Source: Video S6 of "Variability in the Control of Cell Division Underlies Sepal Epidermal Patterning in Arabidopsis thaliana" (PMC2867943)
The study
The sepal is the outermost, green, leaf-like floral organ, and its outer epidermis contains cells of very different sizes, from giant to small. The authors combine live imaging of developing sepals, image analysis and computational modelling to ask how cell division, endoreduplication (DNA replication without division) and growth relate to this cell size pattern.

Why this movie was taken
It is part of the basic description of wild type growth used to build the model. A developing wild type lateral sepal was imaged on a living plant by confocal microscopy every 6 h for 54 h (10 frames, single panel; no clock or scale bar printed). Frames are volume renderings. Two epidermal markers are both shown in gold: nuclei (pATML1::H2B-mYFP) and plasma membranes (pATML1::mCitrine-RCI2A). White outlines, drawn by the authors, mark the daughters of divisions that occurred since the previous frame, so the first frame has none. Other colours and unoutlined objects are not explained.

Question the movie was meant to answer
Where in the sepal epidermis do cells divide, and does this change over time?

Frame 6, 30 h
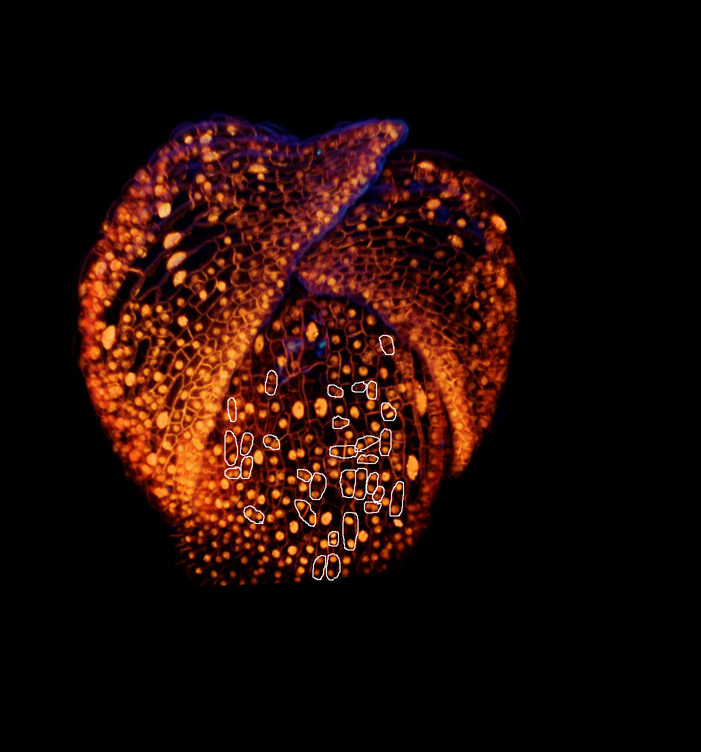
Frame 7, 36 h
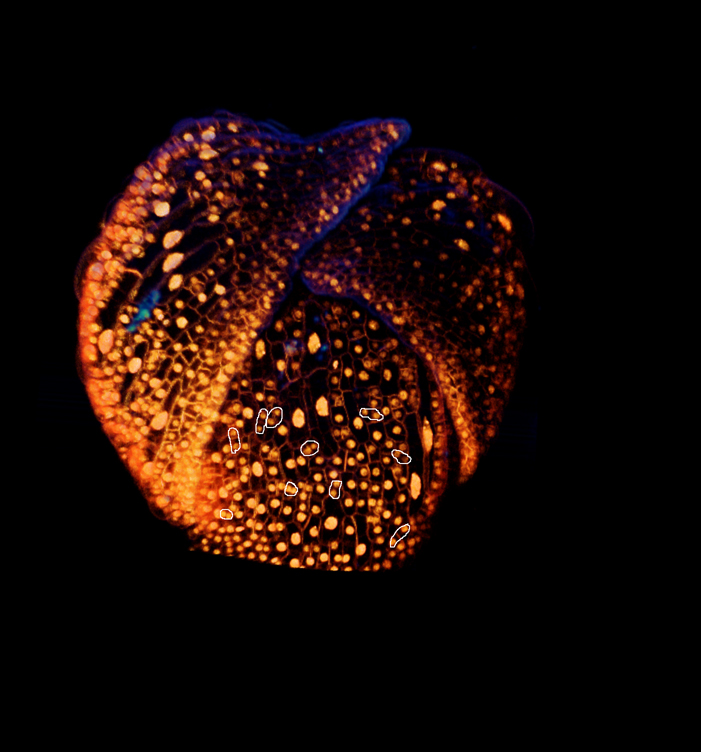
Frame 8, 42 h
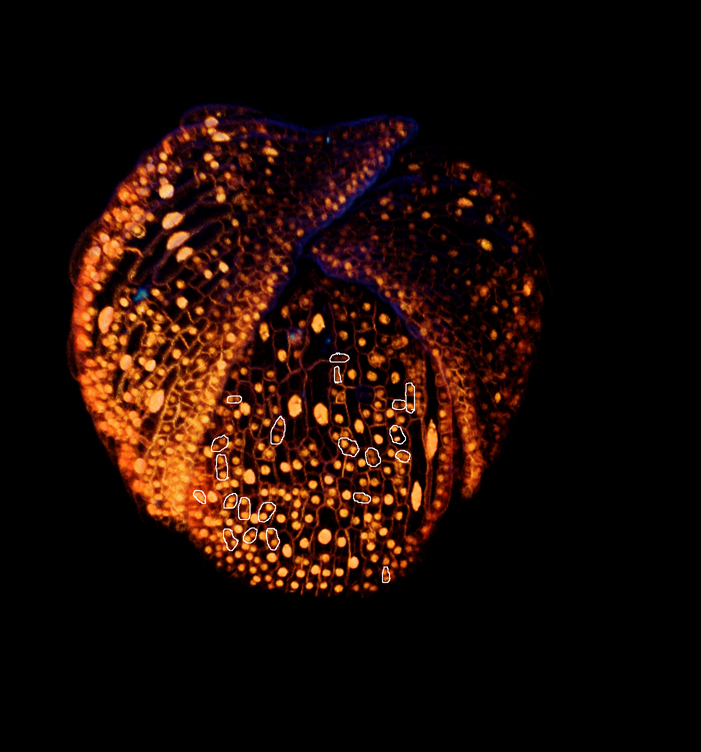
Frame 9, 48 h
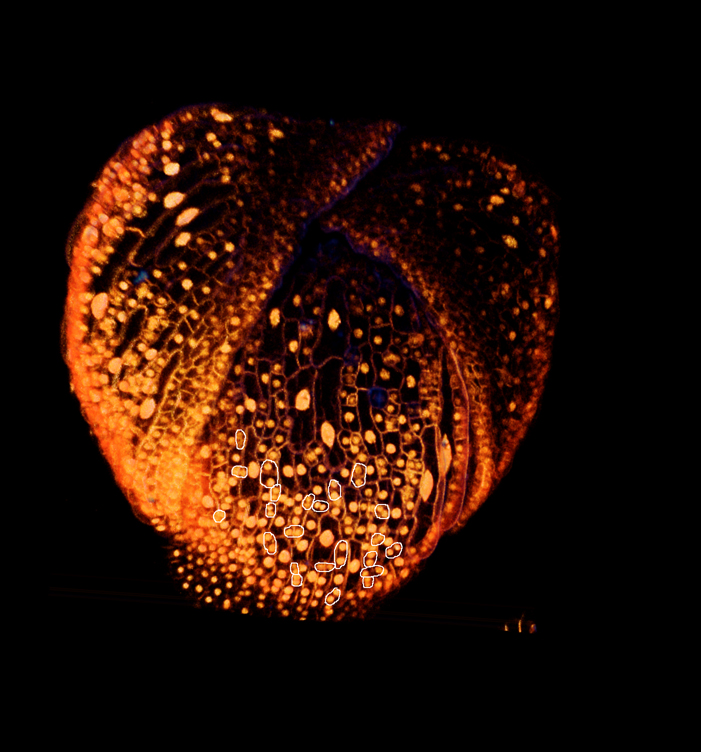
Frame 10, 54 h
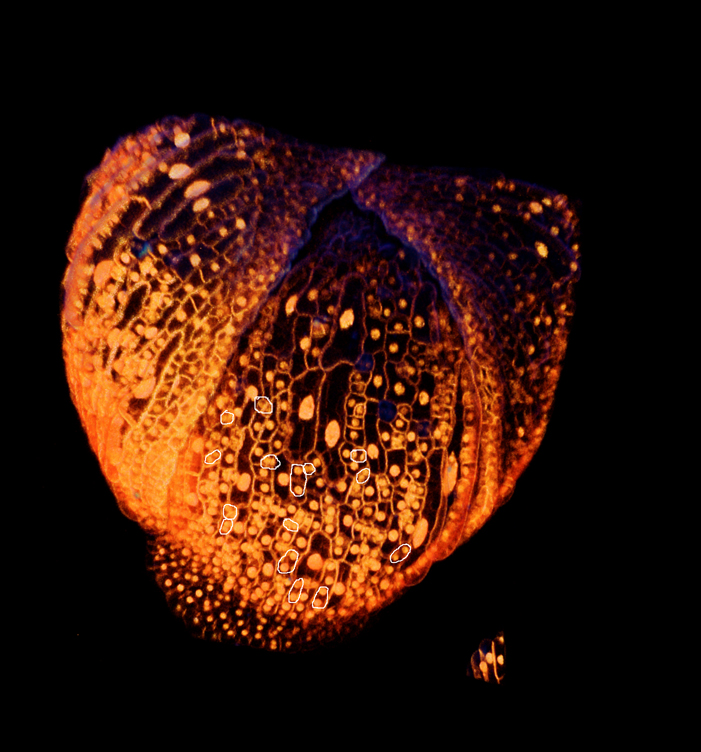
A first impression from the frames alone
Large nuclei of adjacent giant cells appear to move along the cells and then partly reverse. Seen: the two nuclei are nearly level at 36 h, separate tip to base through 42 and 48 h, then draw slightly closer by 54 h. The two enlarged nuclei nearest the tip stay roughly level with each other. Uniform growth or a simple tilt does not easily give a separation that reverses between neighbours. Inference: the nuclei are mobile within giant cells, perhaps on actin. A mobile nucleus would also make nuclear position a poor landmark for growth maps. The background does not mention this.

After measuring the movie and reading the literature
Giant-cell nuclei slide along their cells
In one growing Arabidopsis sepal, the enlarged nuclei of two side-by-side giant cells passed each other, shifting by about 9 and 16 micrometres in 12 hours relative to nearby cell walls, and one of the two then moved partly back.

Sepal giant cells stop dividing, copy their DNA and become long. In Video S6 two lie side by side above mid-sepal, sharing a long wall, each with one large nucleus. The first reader thought these nuclei move along their cells and partly come back.

First, the limits. This is 2 of 2 nuclei in one pair, in one sepal. No original stack, faster imaging, cytoskeletal drug or second well-walled sepal was available. Of two other movies measured, neither clearly repeats it: in late Video S3, 28 of 30 large-nucleus intervals stay within about 5 px of prediction, and Video S2 is inconclusive.

In this pair the movement is real. I located both nuclei by thresholding and read wall junctions by hand, unblinded. Junctions map from frame to frame within about 1-2 px, but the nuclei do not follow. From 36 to 48 h the right nucleus moves about 29 px (16 um) toward the base and the left about 16 px (9 um) toward the tip. From 48 to 54 h the right one returns about 11 px (6 um). The left one's return is not established once uneven growth is allowed for. Its single steps are also no larger than the worst residuals of small nuclei (6-8 px); only its 12 h total stands out. An automated matcher agreed on the direction of relative shifts but not on the left nucleus's last step.

Because the cells are joined, tilt or growth does not easily carry their nuclei in opposite directions along one wall. The line joining the nuclei turns about 80 degrees, the wall about 7. Depth parallax is unlikely but cannot be closed without the stacks.

The reader's details need correction. The nuclei are not level at 36 h: the right one is nearer the tip, so they pass each other. The tip pair, offered as a steady comparison, is not steady. Reversal is shown for one nucleus over one interval.

The cause is untested. Actin is inference from leaf work, and each session also tips, wets and mounts the plant.

The source paper does not discuss this in the passages searched. Fig 3C shows only the final offset; Figs 2 and S4 do not address nuclear position within cells.

Nuclear movement in Arabidopsis epidermis is already known: leaf nuclei are described as constantly moving, with turns, and light relocates them. What remains new is only the setting, so I score this as a modest new instance of a known behaviour.

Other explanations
1. View tilt or registration drift (under 3%). For: the flower grows and registration is rigid. Against: neighbours sharing a wall move oppositely, and the wall turns only about 7 degrees.
2. Uneven wall growth (under 3% for B; perhaps 10% for A's smaller steps). Against: a quadratic growth term leaves the estimates nearly unchanged. For: A's intervals then reach or nearly reach zero.
3. Depth parallax in the volume rendering (about 4%). For: nuclei can move between inner and outer faces and depth is lost. Against: 16 um of axial shift would need a large depth change at a steep view angle. Not testable without the stacks.
4. Nucleus misidentified between frames (under 2%). Against: one giant nucleus per walled cell in each frame, with area rising from 110 to 251 px (A) and, with one small dip, 132 to 263 px (B).
5. Passive displacement by handling: the plant is tipped sideways, wetted with surfactant, mounted under a cover slip, then returned upright. Still real movement, but not normal physiology; perhaps 20%. Against, inferred: gravity alone should not send neighbours opposite ways. Untested.
6. Light-driven relocation: plants in continuous light, imaged at 514 nm. Possible contributor, untested.

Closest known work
Nearest opened: PMC5498514 (passages read). Arabidopsis leaf upper epidermis with H2B:mCherry nuclei; describes the 'constantly moving nucleus', nuclei that change direction, and one that moved more than 12 um from a plastid. Same: epidermal nuclear movement of similar size, with reversal. Differs: leaf, continuous time series, no growing-cell frame. Left as new: only the setting, one pair of growing sepal giant cells measured against their walls.
PMC4911103 (passages read): strong blue light moves leaf pavement-cell nuclei from the cell bottom to side walls over hours. Differs: induced, and across cell depth rather than along a growing cell.
PMC3964046 (tried, not in the open collection): known only through citations.
PMC5333958, PMC11405221 (search openings only, not opened): sepal live imaging, nothing on nuclear displacement in the openings. The searches run found no report for sepal giant cells, which is weak evidence of absence.

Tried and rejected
Automated nucleus matching: the first version failed in S3. The second was usable only for late S3; in the main movie it mismatched dividing nuclei and was not relied on, though its B-A signs agree and its A shift at 48-54 h disagrees. A second giant pair at the curled right margin seems to change spacing but the edge is rotating and landmarks are poor; not counted. S2 residuals rejected as proof because of extrapolation. The tip pair rejected as a steady control.

